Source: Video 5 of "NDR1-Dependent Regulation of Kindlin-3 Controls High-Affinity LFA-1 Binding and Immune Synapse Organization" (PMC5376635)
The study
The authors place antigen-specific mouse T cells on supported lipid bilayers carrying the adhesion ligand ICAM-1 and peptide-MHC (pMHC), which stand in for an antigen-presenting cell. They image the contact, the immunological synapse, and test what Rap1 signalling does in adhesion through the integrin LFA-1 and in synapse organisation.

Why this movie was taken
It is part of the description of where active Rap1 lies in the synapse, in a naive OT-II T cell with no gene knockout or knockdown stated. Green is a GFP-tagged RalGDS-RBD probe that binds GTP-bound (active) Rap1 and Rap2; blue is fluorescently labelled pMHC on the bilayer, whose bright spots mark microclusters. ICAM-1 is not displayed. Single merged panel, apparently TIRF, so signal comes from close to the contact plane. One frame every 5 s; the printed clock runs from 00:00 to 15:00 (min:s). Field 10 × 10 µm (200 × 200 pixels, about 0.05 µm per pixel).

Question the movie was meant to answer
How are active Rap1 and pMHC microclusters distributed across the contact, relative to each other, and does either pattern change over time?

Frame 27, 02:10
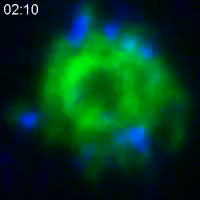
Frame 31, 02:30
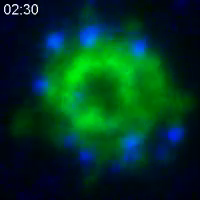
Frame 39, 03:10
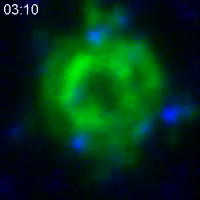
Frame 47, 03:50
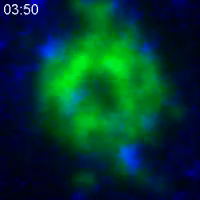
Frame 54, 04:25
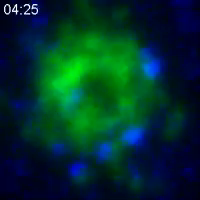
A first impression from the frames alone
The one durable pMHC site sits in a break of the Rap annulus. In the frames, weak pMHC stays at the left inner border from about 01:45 to 15:00 while bright marginal clusters turn over in seconds. The sampled frames (03:50, 04:15, 04:40, 06:00, 07:40, 10:15) place it at or near the break between the two strongest left-hand probe arcs. The later, shorter-lived upper patch (12:25 to 13:20) also lies in the gap between the two upper arcs. Inference: breaks between Rap arcs may be where antigen can reach or stay at the inner border, for example as gates in an adhesive or actin ring or as sites of receptor uptake. Alternatively, engaged receptors may locally exclude or inactivate Rap. This is more specific than 'Rap and pMHC are segregated'.

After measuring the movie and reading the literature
One lasting antigen spot beside the Rap ring
In the one T cell filmed, a single weak antigen patch stays at the inner left edge of the active-Rap ring for over 13 minutes while other antigen clusters come and go, but tests do not show that it picks out a gap in that ring, and it could even be a deposit stuck to the surface beneath the cell.

No second cell, receptor or actin marker, or bleaching test is available, and the control for placement in a gap came out against it. What follows concerns one patch in one cell.

A T cell resting on an artificial antigen-presenting membrane forms a ring of active Rap around a dark centre, while antigen clusters flicker at its margin. The first reader saw one weak antigen patch stay at the ring's left inner border and proposed that it sits in a break of the ring.

The lasting patch is real. It is found in 157 of 157 valid frames from 22 to 181, about 13 minutes; elsewhere in the contact the same detector finds antigen in a median 8% and at most 62% of frames. It is weaker in the first minute, by about twofold depending on scaling.

Its tie to a break is not established. Video 4 is the same cell in the same frames without the antigen overlay. It confirms a dip on the left, and the patch is dimmer in Rap than the flanking arc and knob in 92% of frames. But the patch lies about 0.3 µm to the arc side of the dip, and when its outline is rotated round the ring its Rap level is ordinary (rank 0.36; 0.25-0.62 in nine periods). The deepest of four breaks holds no lasting patch. The brief upper patch is nearer to an arc's peak than to the gap. A random site would lie within 17 degrees of some break 39% of the time. The dip precedes the strong patch and the two do not fluctuate together. Gating and Rap exclusion are thus unsupported, though one cell cannot disprove them.

An immobile ICAM-1 object outside the cell shows that the common leftward shift is stage drift. From frame 27 the patch is fixed to the substrate within about 1 pixel. A deposit stuck in the bilayer is therefore a serious rival; early weakness and an early shift of 3-7 pixels speak against it, but both are blurred by neighbouring antigen and frame-wise rescaling.

My inference is a small eccentric central accumulation or left-over cluster, at about 55%. The source reports the stable inner Rap ring and peripheral antigen, and its averaged heat map, apparently this cell, shows the uneven ring; other cells show central antigen spots. Stable central receptor with dynamic peripheral clusters is established. What remains new is one unreplicated eccentric patch.

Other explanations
1. Immobile bilayer deposit (streptavidin-pMHC aggregate or defect), about 30%. FOR: an off-cell immobile ICAM-1 object in Video 4 drifts from (35,144) to (22,148); from frame 27 patch minus marker is constant (SD 1.0, 0.9 px), a little tighter than patch minus cell (1.2, 2.0). AGAINST: weaker early and shifted in frames 1-26, but frame-wise rescaling and neighbouring blue weaken both points. Not excluded.
2. Gate, retention or uptake site at a Rap gap, or local Rap exclusion by engaged receptors, about 8%. FOR: dimmer than arc and knob in 92% of frames. AGAINST: checks.
3. Autofluorescent or endosomal object in the blue channel, about 7%. Untested.
4. Bleed-through: unlikely. Blue is 0.02 at the bright green arc and 2.72 at the patch; the bright ICAM-1 marker gives 0.10 against background 0.18.
5. Blue overlay making or hiding the green dip: excluded, the dip is in Video 4 without blue.

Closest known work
Nearest: PMC5376635 (source, opened), same cell in Video 4 and apparently Fig 3B. Same: stable inner Rap ring, peripheral pMHC. Left as new: one durable, eccentric pMHC patch on the ring's inner flank.
PMC3421155 (opened, passages): TCR microclusters percolate through the pSMAC to form a stable cSMAC. Same: durable inner receptor with dynamic peripheral clusters. Different: no Rap, no ring break.
PMC4923147 (opened, passages; review): TCR microclusters encircled by a transient LFA-1/paxillin/Pyk2 adhesion ring. Same: complementary receptor and integrin zones. Different: micro-scale, transient, no Rap probe.
PMC6748831 (opened, passages): TCR-bearing vesicles in the cSMAC, left on the substrate when cells move. Same: a possible route to a substrate-fixed deposit. Different: no Rap relation.
PMC12936205 (opened, one passage only): actin-coupled microcluster movement; no bearing on a fixed patch in what I read.
PMC12993941: search entry only, not opened.

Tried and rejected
- Movement with the cell as proof against a bilayer object: dropped, because the immobile ICAM-1 marker drifts too.
- 'Threefold growth': narrowed to 1.8-2.5 fold after a free-position test with four scalings; the fixed disc partly missed the early patch.
- The 166-frame run: replaced by 157/157 valid frames.
- Patch strength against local Rap: no relation (a check gave nan).
- ICAM-1 detections near patch, arc, knob: 15, 37, 23; include noise, not used.
- Seeding by the bright cluster of frames 15-20: suggestive in crops only.

